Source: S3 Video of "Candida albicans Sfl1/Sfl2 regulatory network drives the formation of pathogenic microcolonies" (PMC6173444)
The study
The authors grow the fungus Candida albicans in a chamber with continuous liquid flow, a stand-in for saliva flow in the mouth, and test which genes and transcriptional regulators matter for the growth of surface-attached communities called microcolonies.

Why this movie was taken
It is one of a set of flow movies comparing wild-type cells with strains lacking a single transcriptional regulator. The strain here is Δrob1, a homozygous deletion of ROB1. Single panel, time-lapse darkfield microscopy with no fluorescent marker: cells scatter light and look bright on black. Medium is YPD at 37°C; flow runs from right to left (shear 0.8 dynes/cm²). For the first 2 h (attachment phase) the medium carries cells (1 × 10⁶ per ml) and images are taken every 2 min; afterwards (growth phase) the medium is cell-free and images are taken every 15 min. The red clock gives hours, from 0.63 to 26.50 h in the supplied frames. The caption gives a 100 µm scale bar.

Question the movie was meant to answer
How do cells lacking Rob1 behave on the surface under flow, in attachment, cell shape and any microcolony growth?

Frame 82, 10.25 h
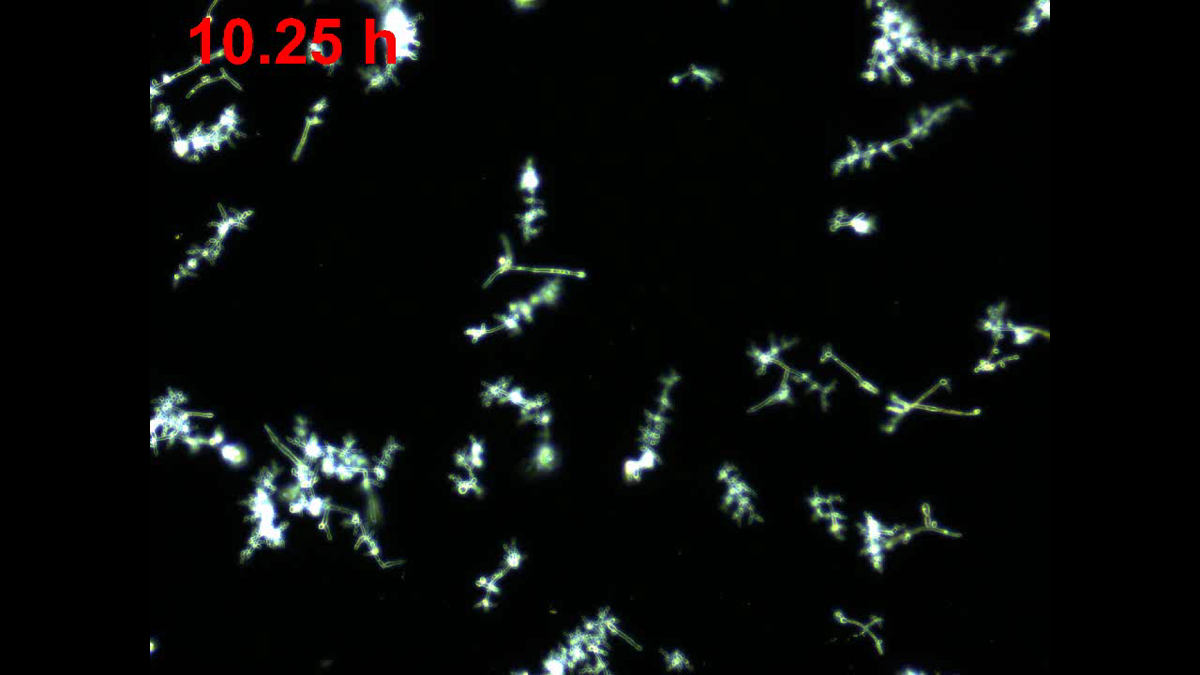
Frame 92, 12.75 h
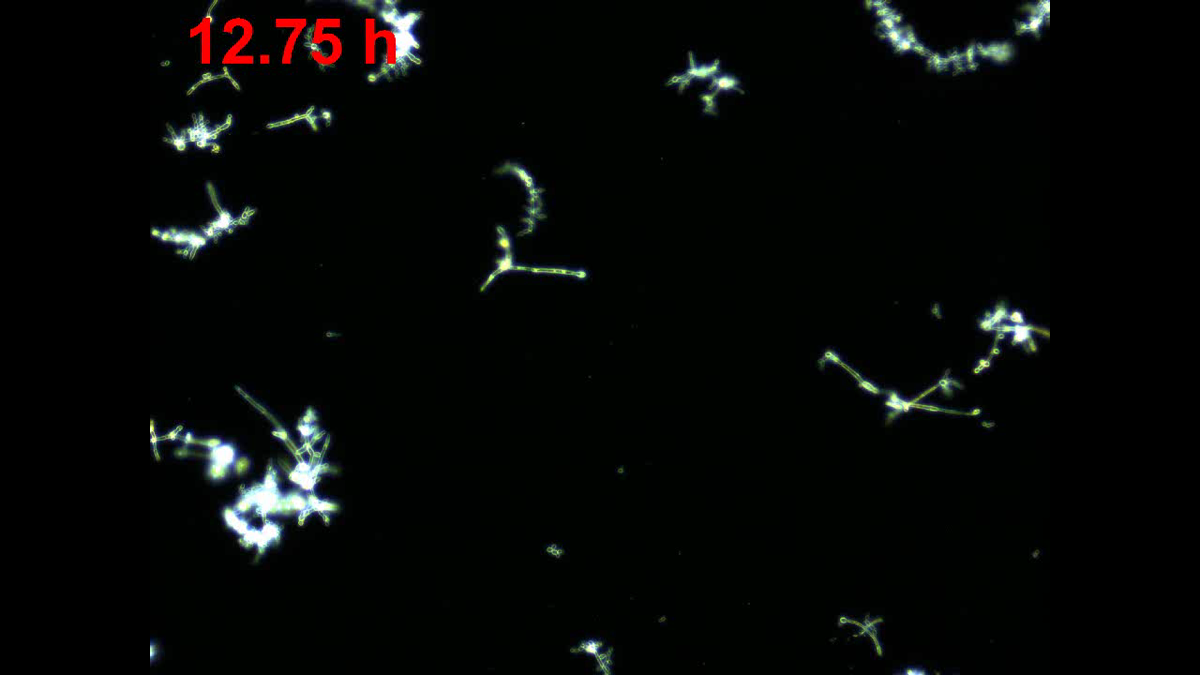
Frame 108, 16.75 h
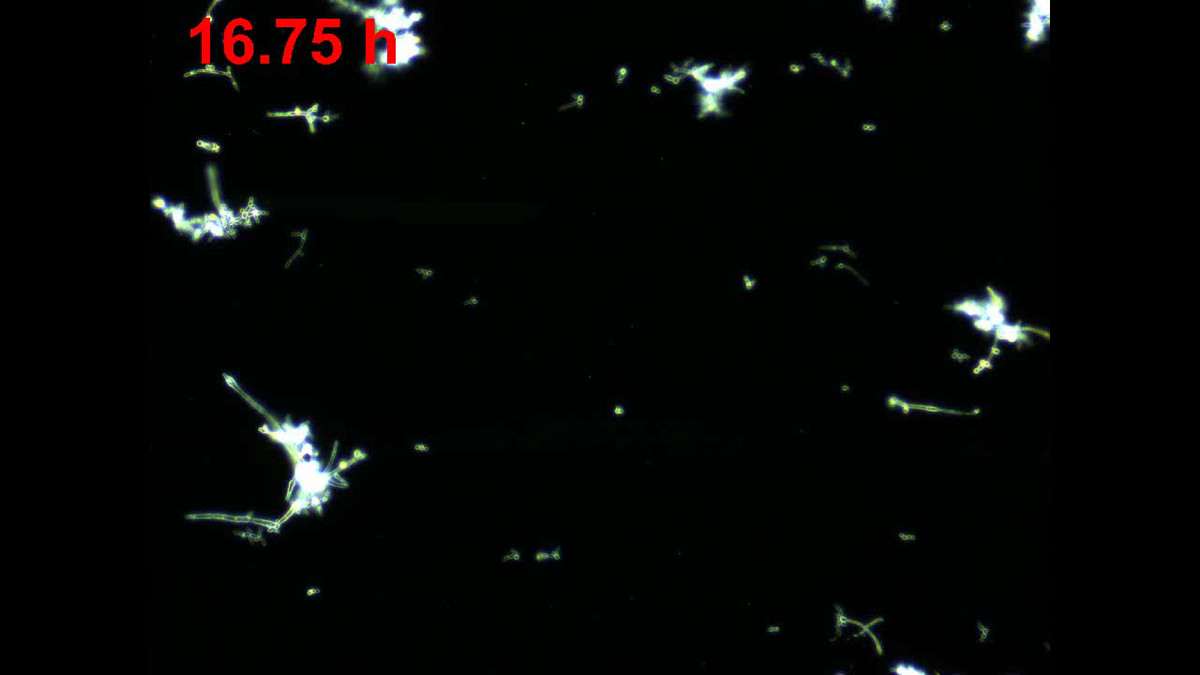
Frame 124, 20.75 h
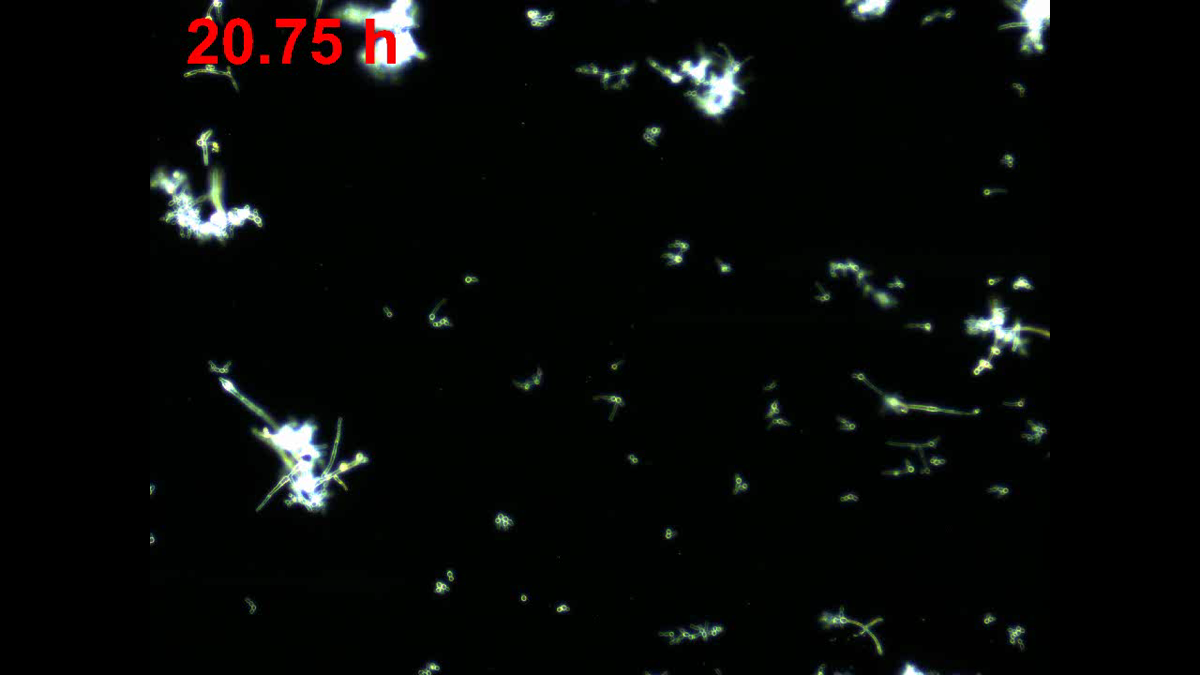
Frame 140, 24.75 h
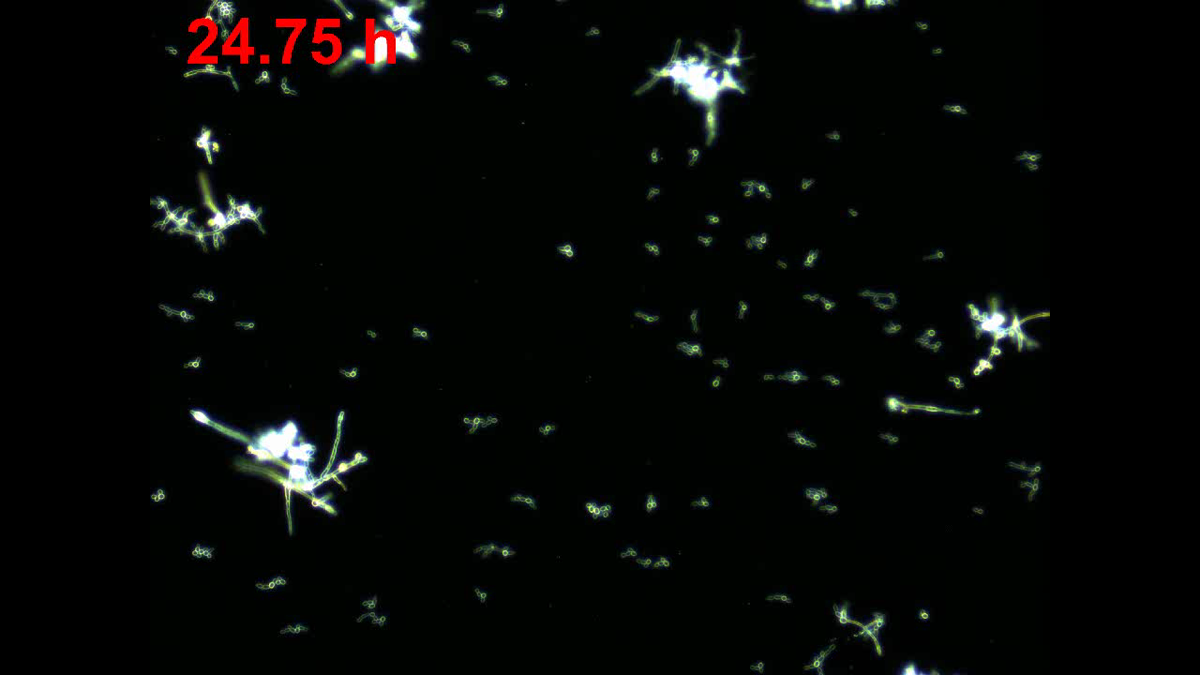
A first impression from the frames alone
Shed cells rarely resettle during the heaviest shedding but colonise the same surface many hours later. Between about 9.25 and 11.75 h the population sheds most of its biomass, yet the exposed surface in the centre stays almost empty. From about 19 h, when little biomass remains in view, dozens of small yeast-like groups dot the same surface. If settlers are simply daughters of visible clusters, settlement should be highest when shedding is highest. The mismatch suggests one of three things: the released cells change state (early losses as non-adhesive filament clumps, late ones as adhesive yeast), the surface becomes conditioned, or an unseen reservoir grows upstream. The absence and later presence of settlers are seen; the causes are inferred. The 15 min interval could hide very brief early settlers.

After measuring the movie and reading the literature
New cells land late on a surface shed bare
In one movie of fungal cells lacking Rob1, few new cells land while the film is being shed, and landings then climb over the rest of the day; their source was not imaged, but it may be cells growing out of view upstream.

What could not be tested comes first: no movie shows where the late cells come from, and passing cells cannot be counted one by one. The source and the change-of-state idea are therefore both inferences.

What is seen is solid for one movie of one field. Candida albicans lacking Rob1 sheds its early film in steps from 7 h; coverage falls from 0.235 at 6.75 h to 0.052 at 11.75 h. Only 3 lasting landings were found at 10-12 h, against 132 at 24-26 h. In a patch bare throughout, new settlers rise from 2 in 1.5 h to 102 in 2.5 h at every threshold tried. Settlement starts near 12 h and climbs, rather than switching on at 19 h.

Settlers are also swapped together. After 19 h, 12 of 31 intervals lost over 40% of them, and these brought 78% of newcomers, while large clusters stayed put. A bubble or pressure pulse could do this; that is a guess. Swaps do not explain the rise, since quiet-interval landings also rise, from 0.5 to 6.3 per interval, and delta-sfl2 rises with no late swap in 37 intervals.

Why the delay? The puzzle assumes that visible biomass is the source. Among 382 late landings, density downstream of visible clusters is 1.04 times that elsewhere (95% CI 0.85-1.27), although one band close behind clusters is enriched 1.7-fold, so a little local seeding is likely. In delta-sfl2, landings climb from 0 to 180 per mm2 per hour starting over an almost empty field. Hidden growth upstream fits both, and the warmed tubing ahead of the slide makes it possible. I put it at 55%. Against it, the rise is clear in only 2 of 5 strains measured: delta-efg1 and delta-ndt80 lack it and WT barely shows it. Passing streaks also do not increase.

That last fact keeps alive the idea that later cells land more readily, at one in five to one in four. Once landed, they stay no longer: 5 of 18 early and 58 of 278 late settlers remain four frames on. Surface conditioning finds no support in delta-efg1, though the strain differs.

The source paper mentions dispersal and regrowth, but the passages and figures I opened neither count settlers nor show the lag. The group's earlier paper already names upstream cells as founders of new colonies. What remains is a time course in two mutants, and a caution: in these two movies the imaged field gains many cells during a phase treated elsewhere as free of newcomers.

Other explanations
1. Released cells change state (early filament clumps, late adhesive yeast), about 25%. For: early losses include whole clumps, late settlers are small groups, and streaks are equally common while landing differs about 20-fold. Against: freshly landed cells stay no longer; still present four frames on are 5 of 18 landed at 9-12.5 h, 16 of 41 at 12.5-16, 20 of 90 at 16-19, 54 of 134 at 19-22 and 58 of 278 at 22-25.3 h. This tests retention, not the chance of landing, which needs single-cell flux and could not be tested. 
2. Daughters of visible clusters, about 10%: overall ratio 1.04, but the 60-150 px bin is enriched. 
3. Surface conditioning, about 5%: delta-efg1 cleared by 9 h without a later rise, but it is another strain. 
4. Settlers rolled along rather than replaced: in 9 exchanges tested, the best common offset paired at most 7 of 44-46 (null 95% 6; that one and frames 132's 5 against 4 slightly exceed the null); shifted-point control 30. Variable rolling is not excluded. 
5. Artefact: threshold and bare area excluded. Early visits shorter than 15 min remain possible; landings including single-frame ones are also low, 4.8 and 3.9 per mm2/h. 
6. Contaminated or recirculated medium, about 5%: filters argue against it, not testable here.

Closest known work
PMC5715965 (opened) is nearest: same flow system, continuous detachment and seeding, and new colonies from cells detached upstream (said of 18 h biofilm at room temperature). Left as new: the time course in delta-rob1 and delta-sfl2 at 37 C, with a low followed by a rise, and the synchronous swapping of settlers. 
PMC6707306 (opened): same system at 23 C; states that no new cells were added in the growth phase and growth came only from cells that remained attached. New objects arriving in the imaged field in these two movies do not fit that assumption at 37 C; its own 23 C data were not tested. 
PMC2847914 (opened): dispersed WT cells are mostly yeast and adhere better than planktonic ones; supports rival 1 in principle. 
PMC2647545 (opened): mass early detachment, biofilm displaced by 8-9 h; no resettling in the passages read. 
PMC6106089 (search opening only): dispersed cells are molecularly distinct.

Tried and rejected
Hourly rhythm of shedding: peak spacing suggested it, but autocorrelation shows no hourly peak in any movie; delta-sfl2 alone has 45-min spacing (0.46 at lag 3) and delta-efg1 a marginal lag-6 value (0.23 against 0.22). Rejected for rob1. 
Common shift of settlers: rejected. 
Streaks as a supply measure: responds to the seeded phase (27 and 21 per mm2/frame) and reads 0 in delta-ndt80 at 2-9 h, but later counts are few; in WT they reach 27 while persistent landings stay near 20 per mm2/h, so streaks do not predict landing across strains. 
Exchanges as a general driver of late landing: rejected, since delta-sfl2 rises with 0 exchange intervals of 37 after 16 h. 
Late settlers sticking longer: not found. The pooled loss in shedding intervals rose from 0.19 to 0.58, but includes older fragments early on. 
Area growth of tracked settlers (doubling 1.4 h): unused, as focus and spreading change area.

